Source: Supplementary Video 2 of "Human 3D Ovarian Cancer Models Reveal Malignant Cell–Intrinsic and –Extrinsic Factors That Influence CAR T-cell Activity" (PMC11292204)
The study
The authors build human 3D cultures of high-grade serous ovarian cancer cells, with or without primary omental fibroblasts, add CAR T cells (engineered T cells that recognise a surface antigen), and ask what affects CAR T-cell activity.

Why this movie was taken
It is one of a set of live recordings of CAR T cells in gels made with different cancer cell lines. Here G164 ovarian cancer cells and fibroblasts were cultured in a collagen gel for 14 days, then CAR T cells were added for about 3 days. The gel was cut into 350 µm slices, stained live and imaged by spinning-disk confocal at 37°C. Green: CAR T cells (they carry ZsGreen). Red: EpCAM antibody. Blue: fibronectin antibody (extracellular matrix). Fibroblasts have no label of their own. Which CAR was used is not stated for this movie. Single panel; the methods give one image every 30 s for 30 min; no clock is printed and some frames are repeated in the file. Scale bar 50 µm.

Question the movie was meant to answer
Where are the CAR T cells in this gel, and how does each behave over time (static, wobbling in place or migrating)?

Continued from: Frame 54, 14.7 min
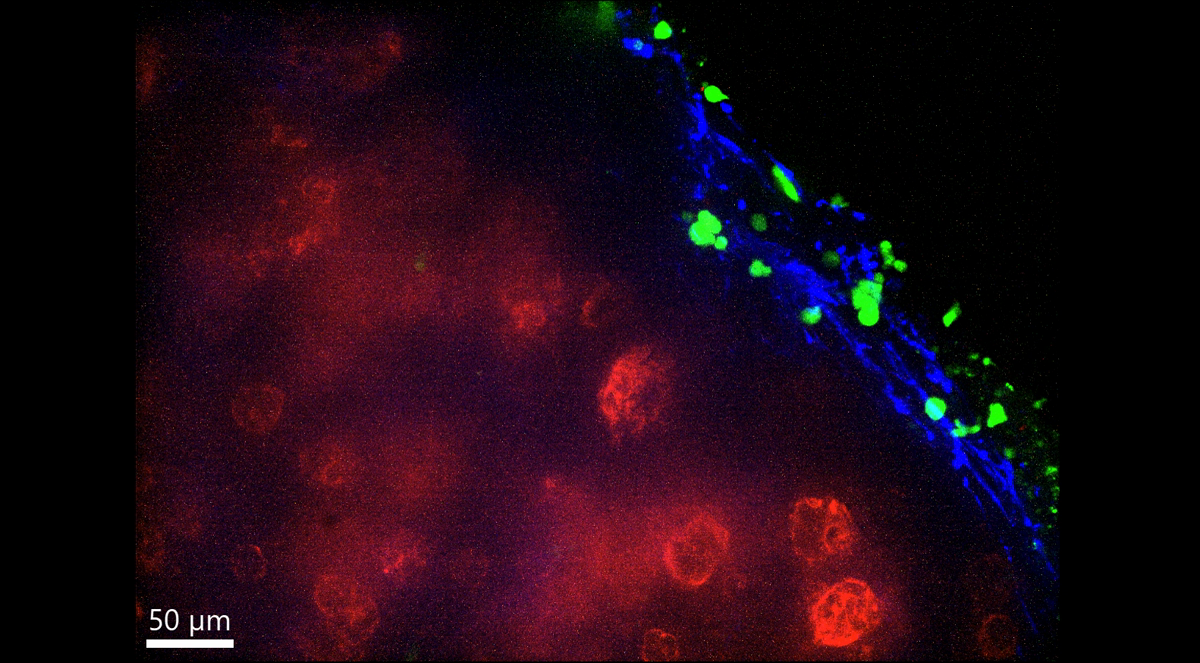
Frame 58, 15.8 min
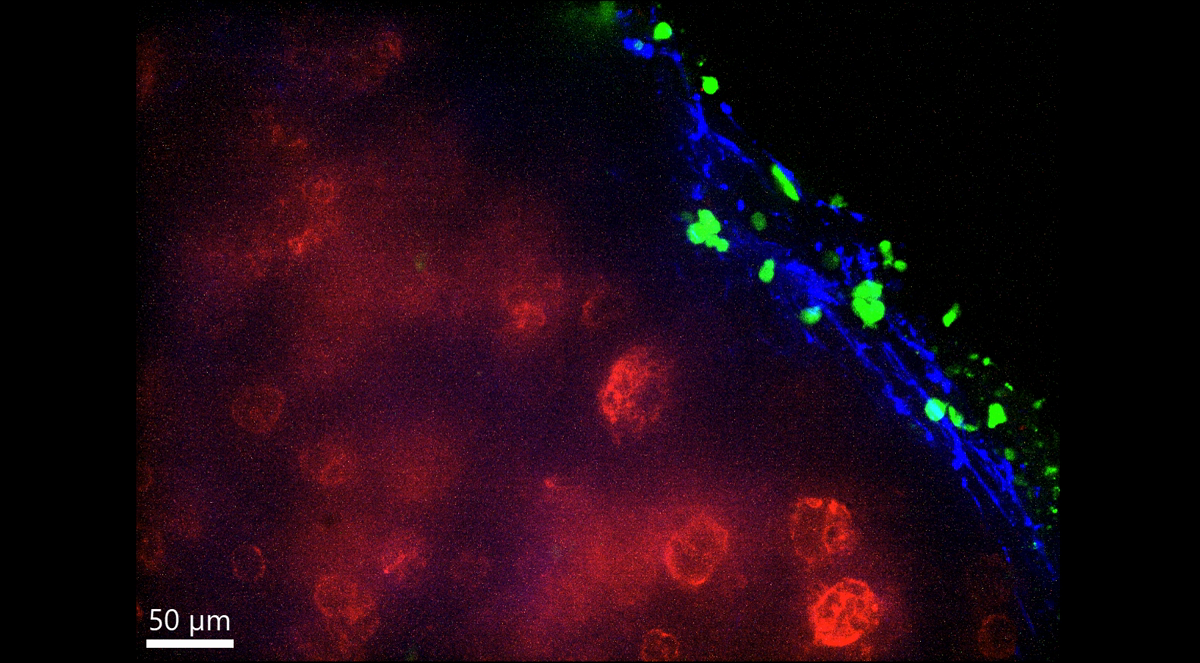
The CAR T cell that came in from the outer debris now turns along the fibronectin fibrils instead of crossing them. Late in the interval its body stretches parallel to the fibrils, with its leading end about 10 µm further on and close to the bright cell there, while a thin tail trails back. This fits contact guidance, with aligned matrix steering the cell along the rim, though another cell entering focus could contribute.

The far-upper migrant first loses its point and rounds up, then moves about 5–6 µm back toward its former partner. The polarity I read last time was therefore short-lived, and its crawling is not committed to one direction. The former capsule-shaped cell draws in its lobes, raises a thin spike toward the margin, then loses it and shifts about 4 µm toward the denser fibrils, probably probing for traction.

The mid-band cells squash into a shorter, broader group. The inner-edge clump reshapes while its neighbour stays in contact at much the same place; both groups still wobble without leaving. The elongated aligned cell keeps its longer shape without travelling, and no entry is visible.

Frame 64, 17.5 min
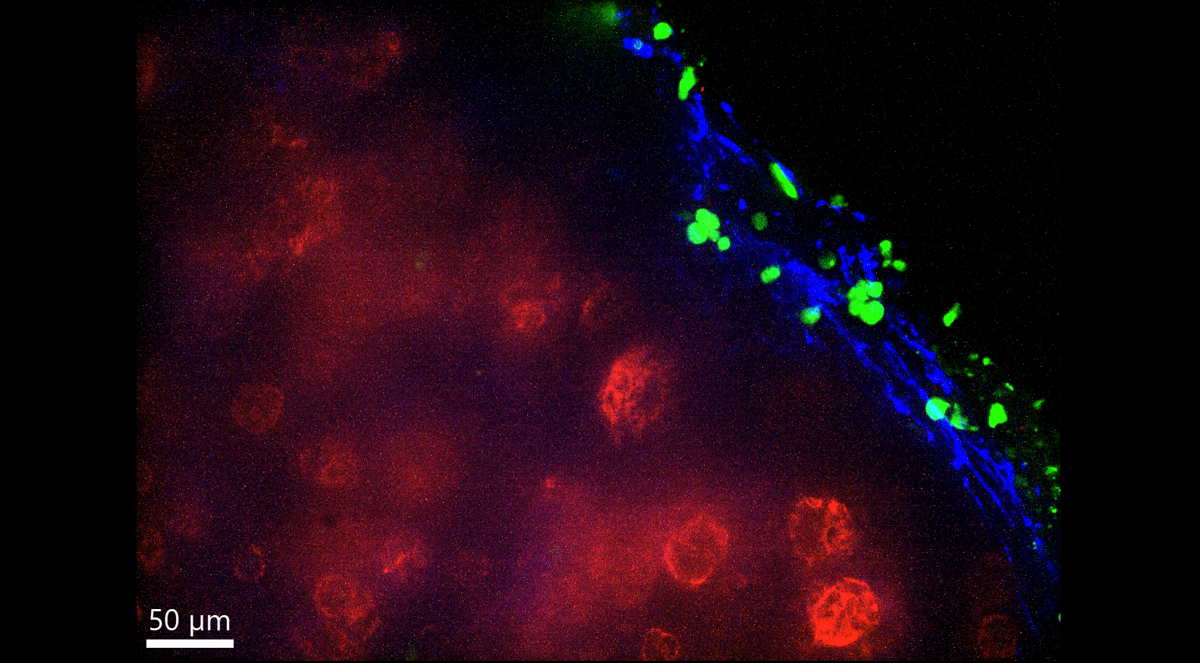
One CAR T cell finally turns inward, though only as far as the fibronectin margin. The far-upper migrant first slides about 6–7 µm toward its former partner with a pointed front. It then swings its broad body toward the gel, and in the last step lengthens and drops about 8 µm inward and along the edge, onto the line of the outer fibrils. That sequence looks like repolarisation after brief probing, so this cell does not simply skirt the margin, as I implied earlier. It remains far from the EpCAM clusters.

The mid-band cells push out an inward spike, hold it for about a minute, then retract it and separate into rounded lobes. This is still wobbling, probably because the protrusion gained no lasting grip. The former capsule-shaped cell rounds, then stretches toward the denser fibrils with little travel.

The cell from the outer debris compacts, then dims and spreads beside the bright fibril cell without advancing, so its guided run has stalled. The elongated aligned cell remains static, and entry is unproven.

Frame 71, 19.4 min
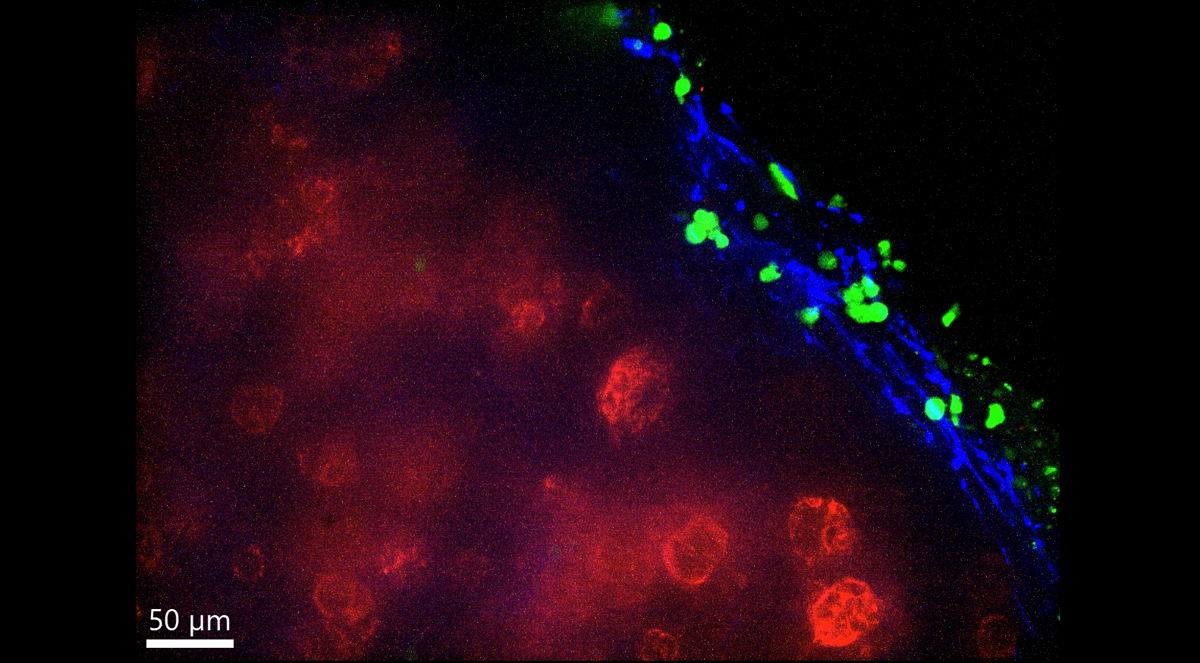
The inward turn of the far-upper CAR T cell does not become invasion. It pushes a small knob toward the outer fibrils, its body widens into a wedge behind it, and in the last step it compacts, with a net shift of only about 4 µm. The knob now lies on the inward side, so it is more probably a probing protrusion than a uropod, and its body may be too poorly anchored or too confined to follow.

The cell from the outer debris gathers its dim, spread form into a bright, narrow body standing beside the bright fibril cell, leaving a gap as that neighbour rounds up. This looks like retraction after failed probing, though refocusing may add brightness.

The mid-band cells bulge into an open arc; late on, the basal sphere slides 4–5 µm outward, yet the group holds together, still wobbling. The inner-edge clump's neighbour stretches back against it. The former capsule-shaped cell points briefly toward the denser fibrils, then turns lobed without travelling. The elongated aligned cell remains static, and no entry is visible.

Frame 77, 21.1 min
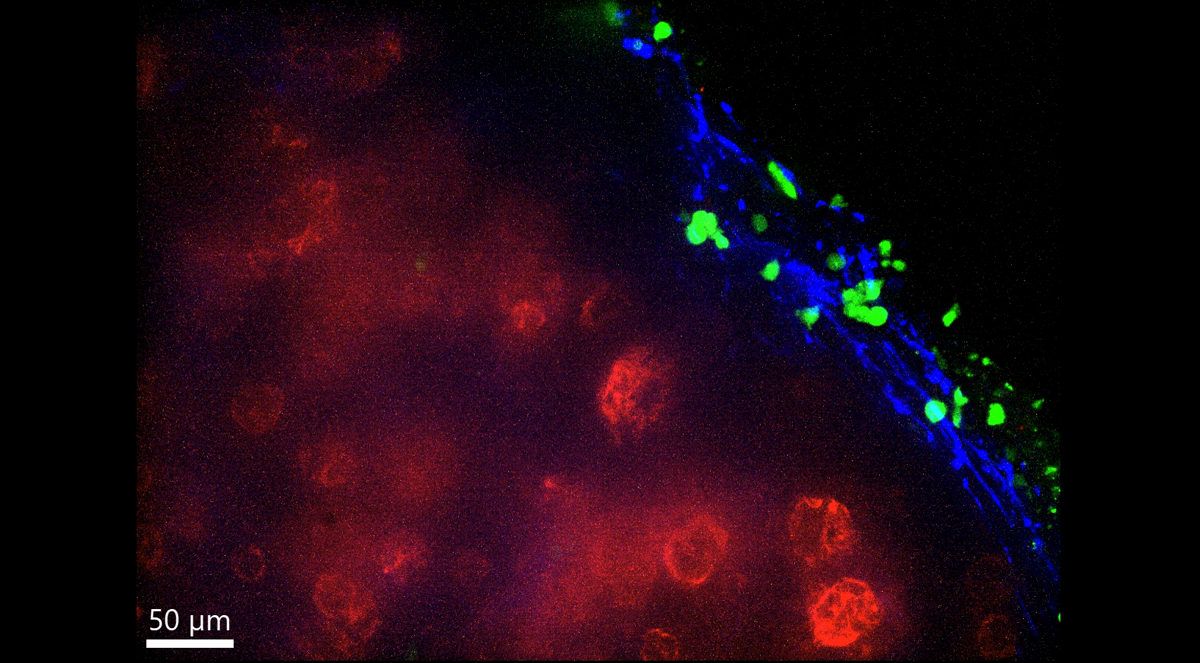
The far-upper CAR T cell, the most mobile so far, leaves the imaged plane. It first draws in its inward knob and becomes ovoid, then stretches into a dumbbell about 18 µm long lying across the margin, one lobe inward and one outward. Thirty seconds later it is gone, while its former partner remains. The narrow waist suggests squeezing through a tight gap or being pulled by opposing grips. Crawling up or down out of focus, or releasing from the gel, probably explains the loss; sudden lysis cannot be excluded. The cell is not seen deeper in the gel, so this is not evidence of invasion.

The cell from the outer debris loses its compact form and becomes irregular, with a narrow spike pointing away from the gel, so it is still probing. The former capsule-shaped cell points toward the denser fibrils, then rounds up with little travel. The mid-band cells spread an outer lobe while their basal sphere stays put, still wobbling. A dim cell within the band shifts 4–5 µm toward nearby fibrils in the last step. The elongated aligned cell remains static.

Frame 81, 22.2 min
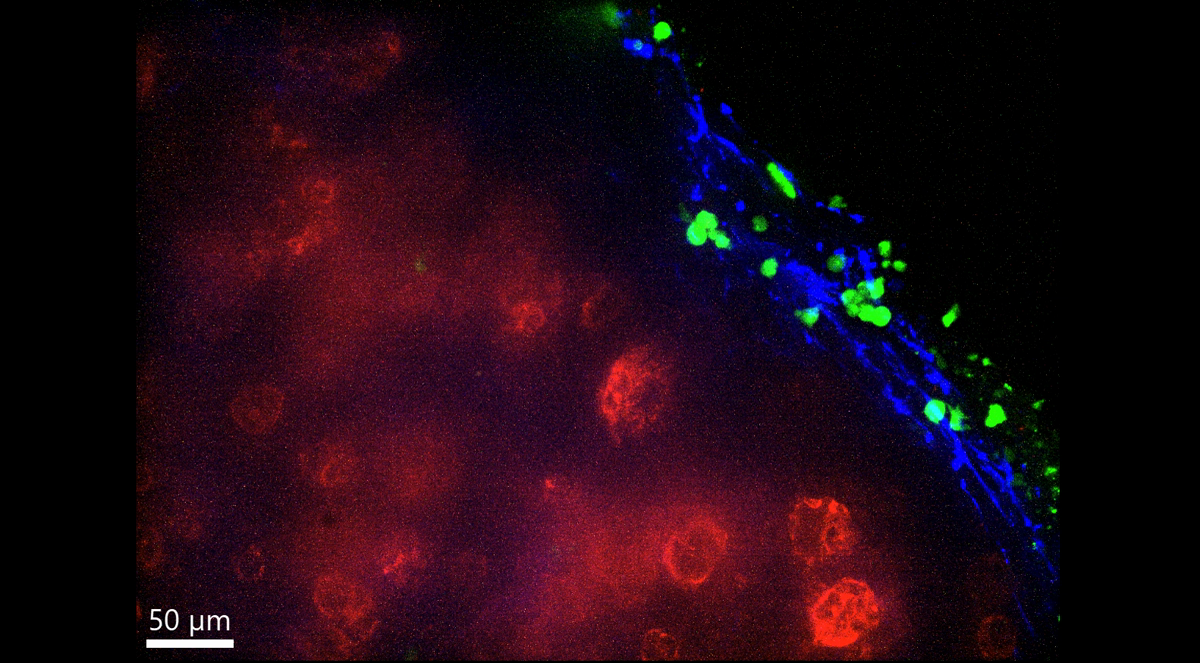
The CAR T cell that came in from the outer debris pulls itself back onto the fibronectin fibrils. Its outward-pointing spike first shortens into a straight, narrow rod, and the outer end then withdraws further, by roughly 10 µm over the whole minute. The inner end broadens and shifts only a micron or two, while a thin spur touches the bright fibril cell. The sequence resembles rear contraction toward a better-anchored end, so the outward spike was probably a trailing tail or failed probe, not a commitment to leave. Matrix or cell–cell adhesion could supply the grip, but the cell still has not crossed the band.

The mid-band cells draw apart into rounder lobes, opening a gap in the group while the basal sphere moves only a couple of micrometres: still wobbling. The former capsule-shaped cell briefly becomes two-lobed, then compacts with little travel. The far-upper migrant has not reappeared, so its fate remains unresolved; its former partner and the elongated aligned cell remain static. No CAR T cell approaches the EpCAM clusters.

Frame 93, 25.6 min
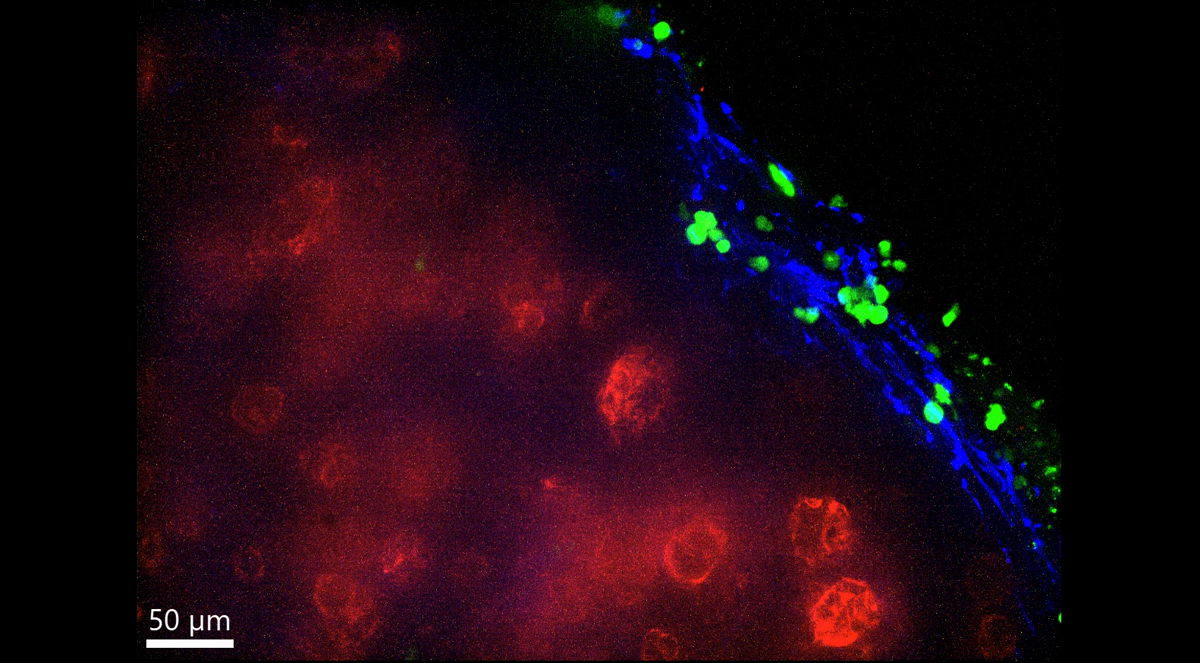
The CAR T cell from the outer debris now migrates along the fibronectin fibrils, so its earlier stall was temporary. It stretches to about 20 µm beside the bright fibril cell, slides past it with a broad front and thin tail, then shortens into a lobed body about 15 µm from its starting point. This sequence fits amoeboid crawling, with protrusion followed by rear contraction. Most of the travel takes about two minutes, or 7–8 µm/min, faster than the 4 µm/min median reported for CD8 T cells in ovarian tumour stroma (PMC4600956). The run follows the fibril axis and carries the cell into the gap between the outermost fibronectin strand and the next one in, which supports contact guidance; it enters the band's outer layer without crossing the band. The neighbouring bright cell hardly moves, so drift cannot explain it.

On the band's deep side, below the mid-band clump, a rounded cell pushes a lobe about 2 µm further toward the gel interior without moving its body. The former capsule-shaped cell creeps 5–6 µm back toward the inner-edge clump, another local reversal. The mid-band cells close their gap and repack around a nearly fixed basal sphere. The elongated aligned cell is static, the far-upper migrant has not reappeared, and no CAR T cell approaches the EpCAM clusters.

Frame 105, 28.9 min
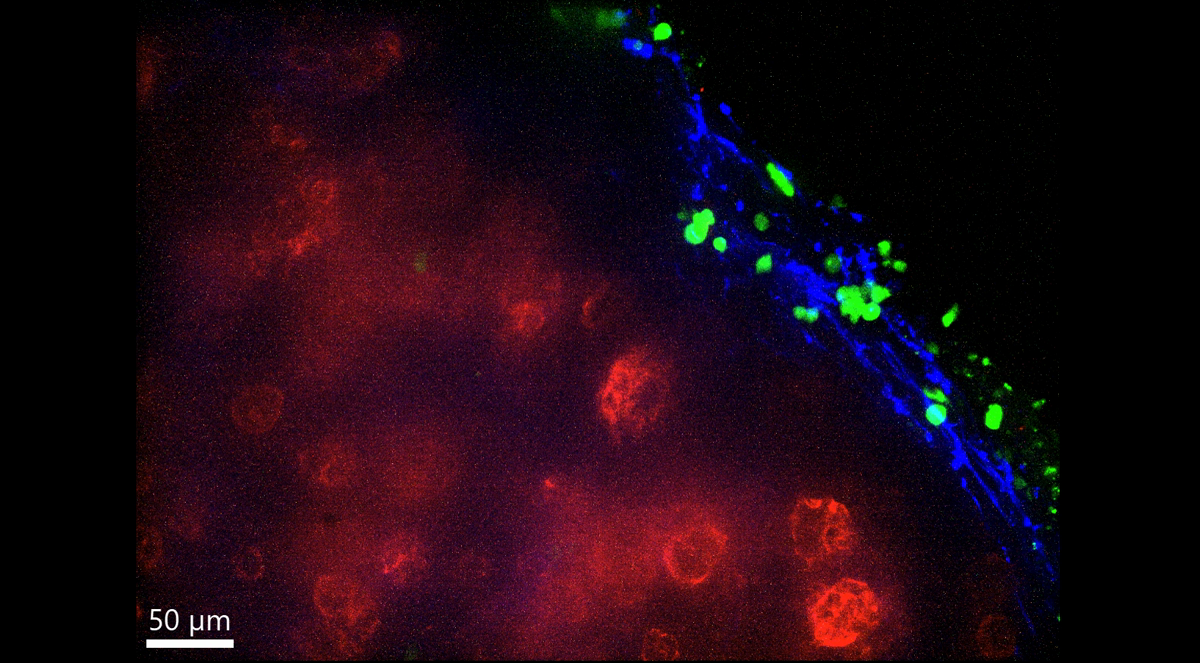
The run along the fibronectin fibrils has ended: the CAR T cell from the outer debris stays beside the bright fibril cell, becoming irregular, then flatter and dimmer, without crossing the band. It may be spreading against its neighbour or partly leaving focus.

The inner-edge clump loses visible contact with its neighbour. The beaded link shrinks first, then a gap opens over the last minute while the neighbour barely moves. The link therefore probably retracted, rather than the neighbour crawling away, so their attachment looks reversible, though contact outside this plane may persist.

The mid-band cells round into distinct lobes, then repack. Their basal sphere shifts about 4–5 µm inward late on while an outer cell becomes pointed, still wobbling. The former capsule-shaped cell turns compact, then angular, moving only 2–3 µm toward the denser fibrils. The elongated aligned cell remains static.

At the far upper rim, an out-of-focus ZsGreen haze extends inward of the margin late on, and the deep faint spot becomes clearer; neither establishes entry.

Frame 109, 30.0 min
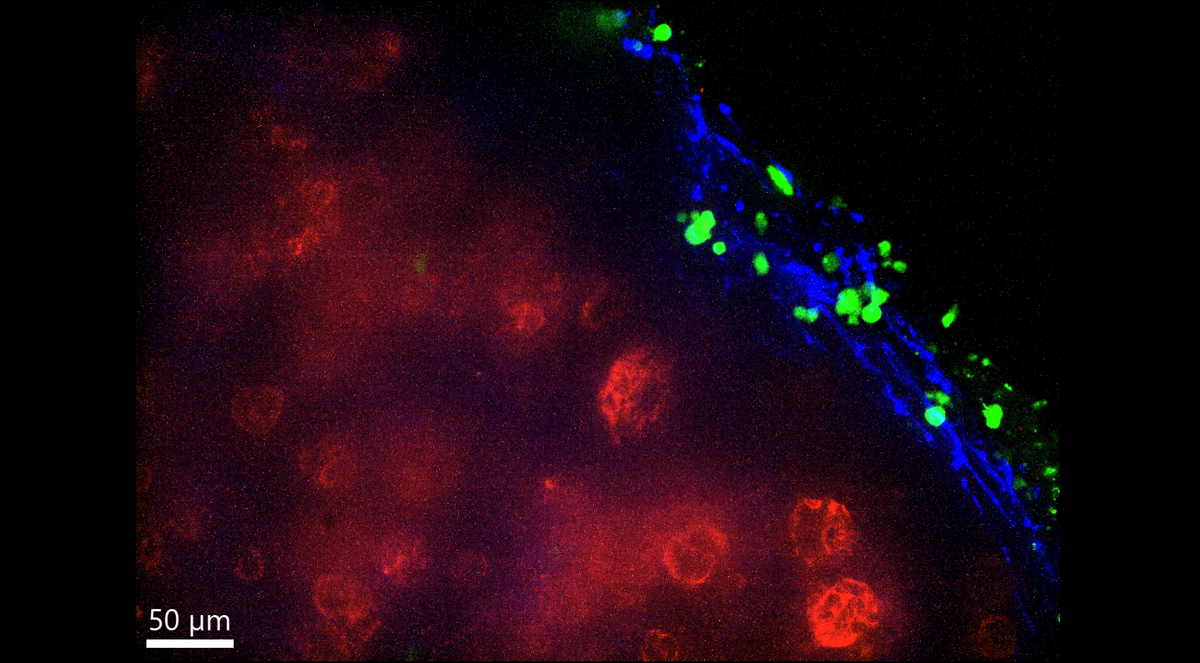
The recording ends with CAR T cells still reshaping at the rim, but with almost no net travel. The mid-band cells pull together on their inner side and open a gap from their outer companions in the last step, while the basal sphere stays put: wobbling to the end. The inner-edge clump's lobes fuse into a compact mass, and its former neighbour rounds up and remains apart, so their separation persists in this plane. The former capsule-shaped cell changes from angular to ovoid, and the cell from the outer debris becomes lobed beside the bright fibril cell. The far-upper haze retracts toward the margin, so it gives no support for entry.

Over 30 min, then, most CAR T cells were static or wobbling, and a few made brief runs mainly along the fibronectin margin. None visibly reached an EpCAM cluster. The dense matrix probably contributes to this retention, but adhesion, T cell–T cell contacts or weak guidance cues could too; without a fibronectin-free comparison, this movie cannot separate them.

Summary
G164 clusters sit deep in this gel, while fibronectin, probably laid down by fibroblasts, forms an aligned band at the margin. About three days after addition, almost all the CAR T cells lie in or just outside that band, although killing needs contact. They are alive and reshape within 30 s, but mostly fail to travel. The far-upper migrant crawled roughly 25 µm along the margin from about 2.5 to 6.4 min, paused, reversed, turned inward to the outer fibrils at 17.5 min, then left the plane near 21 min, fate unknown. A dim cell left the outer side of the inner-edge clump and crawled about 26 µm along the band from 4.7 to 9.7 min, then stopped. The cell from the outer debris reached the fibrils at 12.5 min, stalled, then ran about 15 µm between fibronectin strands from 22 to 25.6 min. Another dim cell, seen just inside the band at first, moved outward and joined the inner-edge clump by about 7 min. The former capsule-shaped cell shuttled with little net gain, while clumps deformed in place. The EpCAM clusters barely changed, and no CAR T cell visibly reached one. Dense matrix, adhesion and weak inward cues could each explain this retention.

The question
The movie answers this partly. Location is clear for this plane: CAR T cells occupy the margin from 0.0 to 30.0 min, apart from two faint deep spots of uncertain identity. The far-upper haze is already present at 0.0 min, so it is not late entry.

Behaviour is mixed. The elongated aligned cell and the far-upper partner do not travel, though the former slowly lengthens and shortens (about 17 to 25 µm); the mid-band and inner-edge clumps wobble (compare 6.4, 14.7 and 21.1 min). The far-upper migrant (0.0 to 6.4 min), the dim cell (4.7 to 9.7 min) and the cell from the outer debris (21.1 to 25.6 min) migrate intermittently; the capsule-shaped cell alternates between wobbling and short runs. Clumping and movement through focus prevent exact counts. The cause of exclusion is not tested within this recording. Among the companion movies, the G164/fibroblast gel without TGFβ-receptor inhibitor repeats the rim-bound pattern, whereas CAR T cells lie beside EpCAM clusters in the inhibitor-treated G164 gel and in the OvCAR3 gel, both with little fibronectin in view; single fields cannot prove the link.

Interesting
First, fibronectin-antibody signal overlaps some CAR T cells, but where I could check it, it looks like fibrils crossing above or below them. A fibril runs unbroken across the bright fibril cell, and when the far-upper migrant leaves at 3.1 min the strand it overlapped stays behind. Matrix bound to the cells or antibody entering dying cells is therefore unnecessary for these two; confidence is moderate to high. Z-stacks and a viability dye would settle the rest.

Second, crawling mostly follows the rim and often reverses, and even the dim cell inside the band came back out. CD8 T cells in human ovarian tumour slices likewise follow aligned fibres and alternate forward and backward in narrow gaps (PMC4600956). Aligned fibres may guide cells sideways without inward bias. Confidence is moderate, because few cells moved. Tracking in 3D with aligned, disordered or fibronectin-depleted matrix, and with integrin blockade, would test it.

Third, clumped cells deform yet rarely leave, and the inner-edge link stretched before separating by 28.9 min. T cell–T cell adhesion may therefore limit entry, though crowding would look similar; confidence is low to moderate. Blocking LFA-1/ICAM-1 or seeding fewer T cells should release them if adhesion matters.

